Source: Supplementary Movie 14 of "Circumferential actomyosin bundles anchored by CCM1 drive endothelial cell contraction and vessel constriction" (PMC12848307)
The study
The authors image endothelial cells in the intersegmental vessels of living zebrafish embryos, 2 to 4 days post fertilisation (dpf), and test how cortical actin organisation relates to cell shape and vessel diameter. They sort cortical actin into circumferential, mesh and longitudinal patterns.

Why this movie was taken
It is one of three laser ablation examples, one per actin pattern; this one is mesh actin in an arterial intersegmental vessel at 2 dpf. The single channel, shown in inverted grey (dark = more signal), is F-actin, presumably the endothelial reporter EGFP-UCHD used throughout the study; the ablation methods do not name the line. The red line in the first frame marks the ablation site (drawn box 0.3 x 6 µm). By protocol, a single 920 nm multiphoton pulse is applied at the 5th of 50 frames, with frames 250-300 ms apart. The printed clock runs from 0 to 12.097 s. Scale bar 5 µm.

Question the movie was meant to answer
Does the cortical actin around the cut site change after ablation, and if so how, where and how fast?

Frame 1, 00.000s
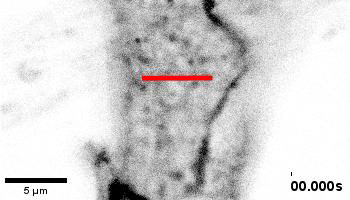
An intersegmental artery at 2 dpf is a narrow tube of thin endothelial cells, joined at junctions and pushed outward by blood pressure. Beneath each membrane lies a cortex of actin filaments, crosslinkers and, in most cells, myosin II, which sets surface stiffness and tension and so could help the cell hold its shape and the vessel its diameter. The reporter, presumably the utrophin actin-binding domain, marks F-actin but not myosin, so tension cannot be read from signal strength.

The cortex here is still intact. Short strands and puncta of F-actin surround paler gaps with no dominant direction, which fits the mesh class. A much denser, continuous F-actin cable bends along the vessel beside this mesh and is probably a cell-cell junction; the very dense patch at the vessel's opposite edge may be another junction or a neighbouring cell.

The planned cut lies across the vessel axis, within the mesh and short of the cable, so it will mainly sever filaments bearing load along the vessel. If the mesh is under tension, its cut edges should spring apart within a frame or so; slower change would suggest viscous flow, contraction or actin turnover. Signal loss alone could be bleaching, so displacement of neighbouring puncta will be the stronger evidence.

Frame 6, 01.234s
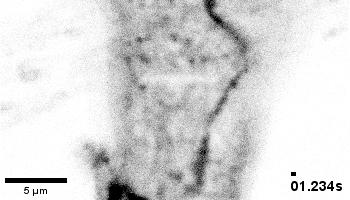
The pulse has now removed much of the F-actin signal from a narrow strip of cortex. Between 0.987 and 1.234 s a pale band appeared along the planned line, about 6 µm long and 1 µm wide, with roughly 60% of the signal gone. The surrounding mesh has not visibly sprung apart: cortex on both sides keeps its position to within about 0.1 µm, and the neighbouring junctional cable is unbroken. The strip is wider than the drawn box, but spread of the laser focus could explain that without any opening.

Either the pulse severed a mesh carrying little tension along the vessel, or crosslinks and membrane attachment hold the edges, or the reporter was partly bleached with filaments intact. Later widening would point to slower, viscous retraction; refilling in place would favour reporter exchange or new actin.

Before the pulse, thin denser bands had already crossed the vessel at 0.246, 0.740 and 0.987 s, each for a single scan and at a different level. The mesh reappeared unchanged after each, so they are not actin assembly. They are probably blood cells carrying the reporter, passing just under the wall; dense-rimmed ovals cross the lumen in the companion ablation movies too. Blood flow is therefore part of the baseline, not a response to the cut.

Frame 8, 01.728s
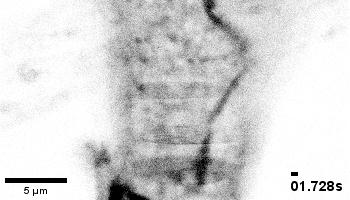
The cut cortex still shows no clear recoil half a second after the pulse. At 1.481 s the F-actin-poor strip persists at about 1.1 µm wide, hardly different from the scan before, and holds a little more signal, nearly half its level before the pulse. By 1.728 s its lower border is overlaid by a denser band, but the punctum just below its end and the junctional cable remain close to their earlier positions. A large, fast elastic opening is therefore unlikely; a small or slower retraction remains possible.

The new bands crossing the vessel below the cut are probably not actin rearrangement. They appear within one scan, have abrupt edges, and run past the junctional cable, so they do not respect the probable cell boundary. They add about as much signal over the cable as over the sparse mesh, whereas refocusing should boost the denser cable more, and the tissue outside the vessel is unchanged in the same rows, which argues against an illumination fluctuation. Labelled blood cells passing under the wall, as in the first second, fit best; a small push on the wall as they pass is possible.

While such a band touches the cut, its extra signal cannot be read as actin repair.

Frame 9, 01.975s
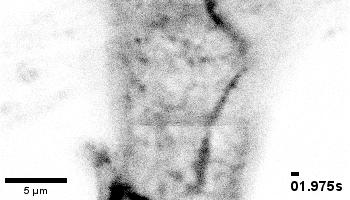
The severed cortex still looks mechanically quiet, about three quarters of a second after the pulse, but some signal is returning to it. The cut line now holds about 60% of its earlier F-actin signal relative to neighbouring cortex, up from about 40% just after the pulse, and its width is still close to 1.2 µm. Partial refilling without the edges moving apart fits exchange of bleached reporter, or fast actin assembly in place; in cultured human cells, bleached actin refilled evenly without outward movement, whereas a cut cortex moved outward within 0.9 s (PMC5673306). This weakens the case for a mesh severed under high tension, though anchoring could still hold it.

The crosswise bands below the cut have vanished within one scan, and the short strands and gaps of the mesh are visible there again, so those bands were not assembled actin. A new band with an abrupt lower border lies just under 4 µm below the cut, and the upper end is denser too. These are probably further labelled cells in the stream. The punctum just below the end of the cut, the strands above it and the junctional cable keep their places.

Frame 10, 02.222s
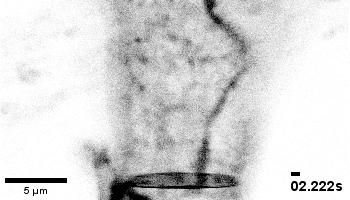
A blood cell carrying the reporter has probably just been caught passing the lower end of the artery, while the cut cortex remains quiet. A lens about 9 µm wide and 1.4 µm tall, with a closed dense rim and spots inside, spans the vessel several micrometres from the cut and was absent 0.25 s earlier. It adds nearly equal signal over the cells on both sides of the junctional cable, which runs straight through it, as expected of a separate body lying beneath both. A rim rich in cortical F-actin fits a cell outline, and a cell moving against a row-by-row scan would be flattened like this, so its true height cannot be read. Similar dense-rimmed ovals cross the open lumen in the companion arterial and venous ablation movies. The cell's type is unknown.

The previous band below the cut has gone, and the junctional cable is continuous there again, so it was not broken. Puncta flanking the cut stay in place. The cut line remains dimmer than its surroundings, with no measurable widening.

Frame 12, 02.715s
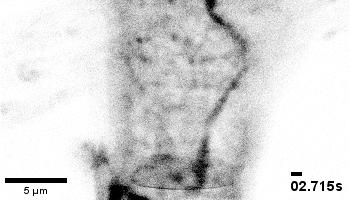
Labelled blood cells are probably still streaming past, while the cut cortex shows no clear recoil about 1.5 s after the pulse. At 2.468 s the lens had given way to a fainter outline at the lower end, and a very dense line about 6 µm long crossed the upper end. Now a dome about 8.5 µm wide and 3 µm tall, with a thin lower border, lies near the lens's former site. An actin punctum inside it was there before and stays put, so it belongs to the wall, and the junctional cable still crosses the dome. A cell outline overlaid on unchanged cortex explains this better than actin being rebuilt; the taller shape could come from a slower cell or a different level through it.

A faint F-actin line now crosses the mesh at the cut, from the punctum just below the strip's end toward the cable. It could be the first actin gathering along the wound margin, or another cell's edge passing; only persistence would favour recruitment. The punctum itself has not moved, so retraction remains undetectable.

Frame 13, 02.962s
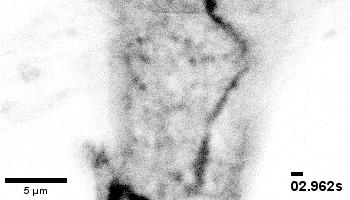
The cortex has returned to its earlier pattern, so the faint line at the cut was probably a passing cell's edge rather than actin gathering at a wound margin. It vanished within 0.25 s, and the punctum just below the strip's end is distinct again in its former place. About 1.7 s after the pulse, neither recoil nor a rim of recruited actin is evident. The cut line holds roughly two thirds of its earlier signal relative to nearby cortex, little more than at 2 s, so its early refilling has slowed.

The dome further down the vessel has also gone, while the punctum beneath it persists and the junctional cable, which looked thicker within it, is narrow again. Cable and mesh were therefore overlaid, not remodelled. A new denser band with a sharp lower border, roughly 5 µm up the vessel from the cut, is probably another labelled blood cell going by.

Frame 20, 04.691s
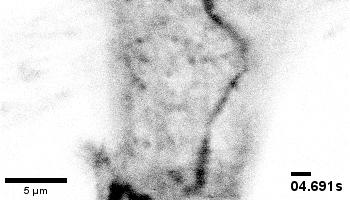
The cut mesh is still not retracting about 3.5 s after the pulse, which argues against a sizeable slow, viscous opening as well as a fast elastic one. The cut line is about 1 µm wide, as it was at first, and has levelled off at 65 to 70% of its earlier signal relative to nearby cortex. Refilling was therefore fast but partial, leaving a dimmer line where actin or unbleached reporter has not been restored. The oblique strand along the vessel's side, the short strands further up and the junctional cable keep their places, and no actin rim has formed. Low tension, strong anchoring or bleaching without real severing all remain possible.

At 3.209 s a band lay along the cut line and briefly raised its signal above the level before the pulse, but it was gone by the next scan, so it was not repair. Labelled blood cells probably caused it. At 3.456 s two bands nearly 6 µm apart shared one scan, with a very dense dash about 2 µm long at the edge of one; several cells or fragments in the stream would explain that. The denser patch now at the lower end is probably another.

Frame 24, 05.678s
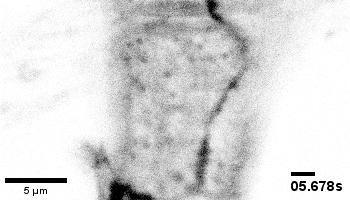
The cut mesh remains mechanically quiet about 4.5 s after the pulse, while labelled blood cells probably keep passing beneath it. The cut line is still dimmer than the cortex around it, holding about two thirds of its earlier signal, and it has not widened. The oblique strand beside the vessel edge, the lower puncta and the junctional cable keep their places, and no actin rim persists.

The denser patch at the lower end at 4.691 s had gone by the next scan. A faint band crossed the lower mesh at 5.184 s, where the cable also briefly looked thicker. At 5.431 s a very dense lens, nearly 8 µm wide and under 1 µm tall, appeared at the lower end, shaped like the cell outline of 2.222 s. Now that lens is gone and curved bands lie at the upper end. If scanning runs downward, these last two sites were imaged almost back to back. One fast cell or two cells could account for them, and the frames cannot tell which.

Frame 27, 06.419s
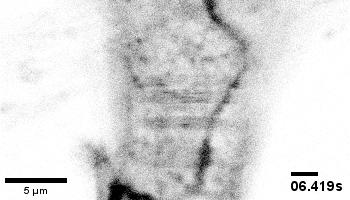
Labelled blood cells are probably crossing the middle of the mesh now, with no sustained response in the cut cortex about 5.2 s after the pulse. The curved bands at the upper end were gone by 5.925 s, leaving the resting pattern with its dimmer cut line. A single short band met the junctional cable at 6.172 s, then vanished as several others appeared, the two clearest just over 2 µm apart.

The upper new band contains fine, slightly oblique strands and could be mistaken for actin gathering just below the cut. It appeared within one scan and ends abruptly along the scan rows, so streaks from a moving cell are likelier; persistence would change that reading. The cable seems displaced sideways within the bands, by only about 0.1 µm. A passing cell may be nudging the wall, or its signal beside the cable may merely skew the outline. The oblique edge strand has not moved, so recoil remains undetected.

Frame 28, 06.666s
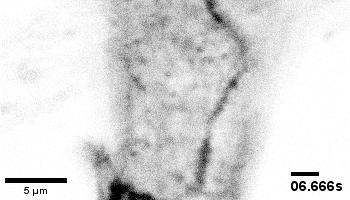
The mesh and cable are back to their resting pattern within one scan, so the crosswise bands were not actin recruited to the cut. The fine strands that filled the upper band, which looked most like real filaments, have gone, leaving scattered short strands and pale gaps. The junctional cable has lost its small sideways offset and runs smoothly again. A labelled cell that overlaid, and perhaps slightly nudged, the wall explains this better than local actin turnover.

About 5.5 s after the pulse, the oblique edge strand is still in place, so there is no sign of delayed recoil. The pale patch beside that strand is now clear again. It lies on the cut line, which still holds only about 65% of its earlier signal relative to nearby cortex, and merges with a natural gap just below. It is therefore a real remaining deficit, but at under 1 µm across it has not opened. The weak stretch of cable at its lower bend is not a new break, since it was already faint.

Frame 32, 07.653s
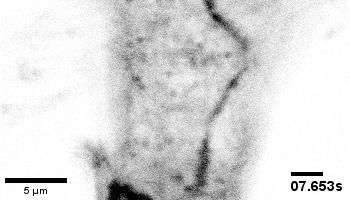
The cut mesh still shows no opening about 6.5 s after the pulse, while labelled blood cells probably continue to pass. At 6.913 s an F-actin arc about 8 µm wide bowed across the lower end, over the junctional cable, and was gone by the next scan; it resembles one edge of a cell outline. At 7.406 s a thin line about 4 µm long crossed the upper mesh. It could pass for a newly assembled circumferential bundle, but it too lasted one scan.

One actin punctum beside the cable's upper bend, about 2.5 µm from the cut, has become distinct since about 6.7 s, while neighbours in the same short row have faded. It was faint before and lasts through several scans, unlike the bands. This could be local actin turnover, a delayed response to the cut, or a slow change of focal level. The broader density around the puncta in this scan is new, so only persistence would support wider recruitment. The oblique edge strand and the cable keep their courses, and the cut line has neither widened nor refilled further. The lower mesh is denser in this scan, probably from another cell beneath it.

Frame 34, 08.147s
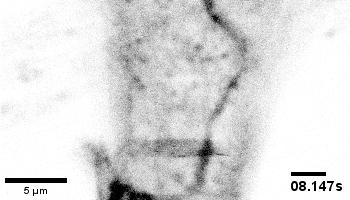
The broader F-actin density beside the cable's upper bend has not held up, but one punctum within it has. By 7.900 s the patch had resolved into separate puncta, and the one that became distinct at about 6.7 s is still there and now denser than its neighbours. About 7 s after the pulse, this is the only lasting actin change near the cut. It sits about 2.5 µm away rather than at the margin, so ordinary turnover or a focus change is as likely as a response. The oblique edge strand and cable keep their courses, so no recoil is detectable.

Another labelled blood cell has probably been caught passing. Within one scan, a band about 7.5 µm wide and 1.4 µm tall appeared across the lower mesh, where only scattered puncta lay before. Its sharp lower border resembles a circumferential bundle but runs straight past the junctional cable. The band adds about the same signal over the cable as over the mesh, as an overlaid body would. Persistence would challenge that reading.

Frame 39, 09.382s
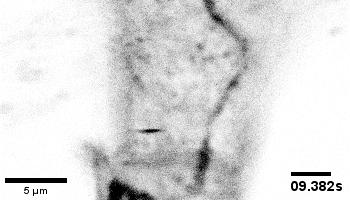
The cut mesh still shows no opening about 8.2 s after the pulse. The lower F-actin band faded to a faint line at its lower border by 8.394 s and was gone by 8.641 s, so it was not a lasting circumferential bundle. For the next half second few labelled cells crossed, and the resting cortex was clear: the oblique edge strand and cable stayed in place, the punctum near the cable's bend remained distinct, and the cut line stayed at about 60% of its earlier signal without widening.

Now a diffuse band crosses the lower mesh and adds signal over both mesh and cable, as expected of another labelled cell beneath the wall. A separate, very dense spindle about 2 µm long and 0.3 µm tall appeared in the same scan. It is far denser than the mesh there, so it is probably not cortex. A small fluorescent cell or fragment in the bloodstream, or the densest edge of a larger cell, caught over a few scan rows, is a plausible guess.

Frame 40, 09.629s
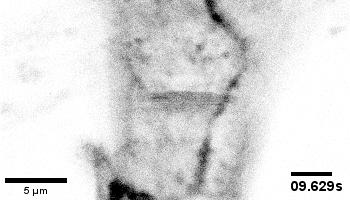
A labelled blood cell is probably now passing beneath the mesh just below the cut, while the severed cortex still shows no directed response about 8.5 s after the pulse. The very dense spindle vanished within one scan, which fits a fluorescent cell or fragment carried off by flow. The diffuse lower band went with it and the cable there narrowed again, so that band was not assembled actin.

In the same scan, a new band about 6 µm wide and just over 1 µm tall appeared between the oblique edge strand and the junctional cable. Most of it stops at the cable, unlike several earlier bands, so it resembles a circumferential bundle within one cell. However, a fainter part continues beyond the cable, and its sudden onset and sharp upper border, parallel to the scan rows, still favour a cell passing under the wall; only persistence would support recruitment. The edge strand and the puncta on either side of the upper mesh hold their places, so recoil remains undetected.

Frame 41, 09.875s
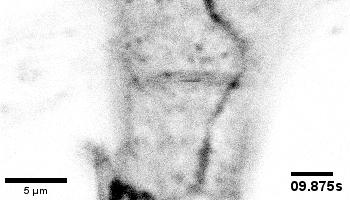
The F-actin band below the cut did not persist, so it was not a circumferential bundle being built there. That cortex has returned to sparse mesh and the junctional cable beside it is smooth again. In the same scan, another band about 9 µm wide and 1 µm tall appeared nearly 2 µm further up the vessel, directly over the cut line. If it were the same bundle sliding, it would need about 7 µm/s, far faster than a cortical actin flow is likely to be. Lying on the wound, it could also be mistaken for repair, but it carries almost twice the signal this cortex had before the pulse and arrived within a quarter of a second. A second labelled blood cell is likelier.

A thin line within the band, about 1.5 µm long, resembles a filament bundle, but only persistence would support that. The oblique edge strand is harder to trace below the band, while the puncta above it hold their places, so about 8.7 s after the pulse neither recoil nor sustained recruitment at the cut is evident.

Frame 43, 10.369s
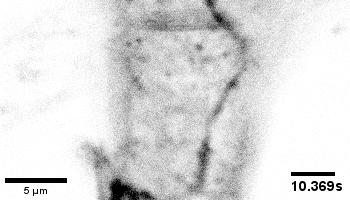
Labelled blood cells probably keep passing, while the cut mesh shows no opening about 9.2 s after the pulse. The band over the cut and its thin filament-like line vanished within one scan, and the cut line is back at about 60% of its earlier signal, so neither was lasting actin assembly or repair. The oblique edge strand, hard to trace beneath that band, is distinct again in its former place, so it had not been lost or pulled away.

At 10.122 s a dense lens about 7 µm wide, with a very dense lower line, appeared at the lower end, again like a cell outline; now it is gone and a band of similar width meets the cable at the upper end. As at 5.431 and 5.678 s, downward scanning would image these sites almost back to back, so one fast cell or two could explain them. The short row of puncta leading from the upper mesh toward the cable, present since the start, is still in place. Beside it the punctum that emerged at about 6.7 s remains the densest, so a local change has lasted without the cortex moving.

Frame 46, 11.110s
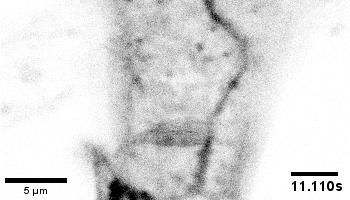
At least three more labelled blood cells have probably passed, while the cut mesh shows no recoil about 10 s after the pulse. At 10.616 s the upper band had gone, and a diffuse band across the middle of the mesh appeared in the same scan as a dense arc over the lower end and cable, nearly 6 µm away. Both were gone by 10.863 s, so neither was assembled actin.

Now an F-actin dome about 7 µm wide and 2 µm tall covers lower mesh that was sparse one scan ago. A fine line within it resembles a bundle, but its sudden onset and sharp lower border, with a faint continuation past the cable, favour a cell beneath the wall.

The row of puncta toward the cable and the denser punctum beside it persist from scan to scan, so they are probably part of the wall's own cortex. That punctum has not moved since it emerged, and the edge strand holds its place, which argues against slow retraction reaching this far from the cut.

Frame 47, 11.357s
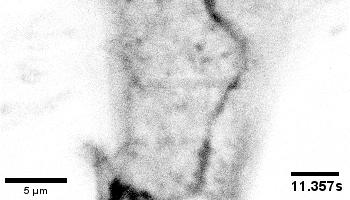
The F-actin dome over the lower mesh vanished within one scan, so it was not assembled actin and was probably another labelled blood cell. Sparse mesh with a few faint patches is back there, and the junctional cable has returned to its weak stretch just above its dense lower part.

A fainter F-actin line, about 8 µm long and under 1 µm thick, now crosses the vessel from the lower end of the oblique edge strand to the cable. It overlaps the cut line, lifting its signal to nearly 90% of the earlier level, and it seems to join strand and cable, so it resembles repair or a thin circumferential bundle. However, it appeared in one scan and runs along the scan rows, like earlier bands that disappeared, so the edge of a passing cell remains likelier unless it persists.

The upper puncta and edge strand hold their places about 10.2 s after the pulse, so the mesh still shows no recoil. That quietness fits low tension or strong anchoring, but bleaching without severing is not excluded.

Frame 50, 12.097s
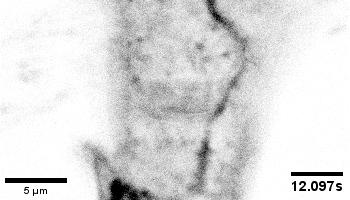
The cut mesh ends the movie about 11 s after the pulse with no visible recoil or actin rim, but with a lasting deficit along the cut. The line joining the edge strand to the junctional cable did not persist, so it was neither a circumferential bundle nor repair. By 11.604 s the cut line was again at about 63% of its earlier signal relative to nearby cortex, and it is still under 1 µm wide, so it refilled partly in the first second and hardly at all since. Cortex on the two sides has separated by no more than about 0.1 µm. This fits low tension along the vessel or firm anchoring, though bleaching without severing remains possible.

A band about 8 µm wide ran past the cable lower down at 11.604 s and was gone by the next scan. Now a basin-shaped patch about 3 µm tall covers the mid-mesh just below the cut, with a fine line near its lower border; another labelled blood cell is likely. Bands like these crossed in three of the first five scans, before any visible effect of the pulse, and in most scans after it, so ablation is unlikely to have caused them.

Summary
In this artery, thin endothelial cells bear blood pressure with a cortical F-actin mesh bounded by a denser cable, probably a junction. Between 0.987 and 1.234 s the pulse left a pale strip about 6 µm long and 1 µm wide that had lost about 60% of its signal. Relative to nearby cortex it refilled from about 40% to 60% of its earlier level by 1.975 s, levelled off at 60 to 70%, and stayed there to the end. It never widened. The oblique edge strand and cable kept their courses, and no actin rim formed.

Crosswise bands, lenses and domes came and went, usually within one 0.25 s scan (0.246, 2.222, 9.875 s). They were present in three of the first five scans, before any visible effect of the pulse. They add similar signal over cable and mesh and none outside the vessel, and some have a closed dense rim. The companion movies show similar rimmed ovals in the open lumen. They are therefore probably blood cells carrying the reporter, flattened or stretched by their motion during scanning.

The wall's own cortex changed in one place: about 2.5 µm from the cut, a punctum near the cable's upper bend became distinct from about 6.7 s and lasted, while neighbours faded.

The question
Yes, but only locally. The cortex lost F-actin signal along the cut within one frame and partly refilled in place within about 0.75 s, leaving a dimmer line that lasted about 11 s. No recoil followed: the strip was 1.0 to 1.2 µm wide in the first second and 0.8 to 0.9 µm later, and the two sides separated by no more than about 0.1 µm. By the same measurement, the companion cut through circumferential actin (Movie 13) opened from about 1.2 to 2.1 µm within roughly 4.5 s, so an opening of that size would have been seen here. The longitudinal companion (Movie 15), in a vein, stayed near 1.1 to 1.2 µm. The mesh probably carried little tension along the vessel or was firmly anchored. Bleaching without severing would look similar: in cultured human cells, bleached actin refilled evenly without outward movement, while a cut cortex moved outward within 0.9 s (PMC5673306). The mesh cut runs across the axis and the circumferential cut along it, so pattern and direction differ together, and these are single examples.

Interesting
1. The cut line refilled quickly but only to about two thirds. Exchange of bleached reporter followed by a stable unrecovered fraction, or partial actin loss, could explain this. A sub-ablation bleach of the same strip, with a membrane marker, would separate them.

2. The lasting punctum near the cable's bend could be normal actin turnover, a delayed response or focus drift; my confidence is low. Fast volumes compared with uncut cells would separate these.

3. Passing cells displaced the cable's apparent position by about 0.1 µm (6.419, 9.629 s). They may nudge the wall, or their signal may skew its outline. A second label for blood cells, faster scanning and reversible flow arrest would test this.

4. At the vessel's lower edge, the actin-rich knot beside the very dense patch gradually faded into a thin-walled, pointed wedge by 12.097 s. It could be a protrusion, junction remodelling or a different focal plane; my confidence is low. Longer three-dimensional imaging with membrane and VE-cadherin markers would identify it.

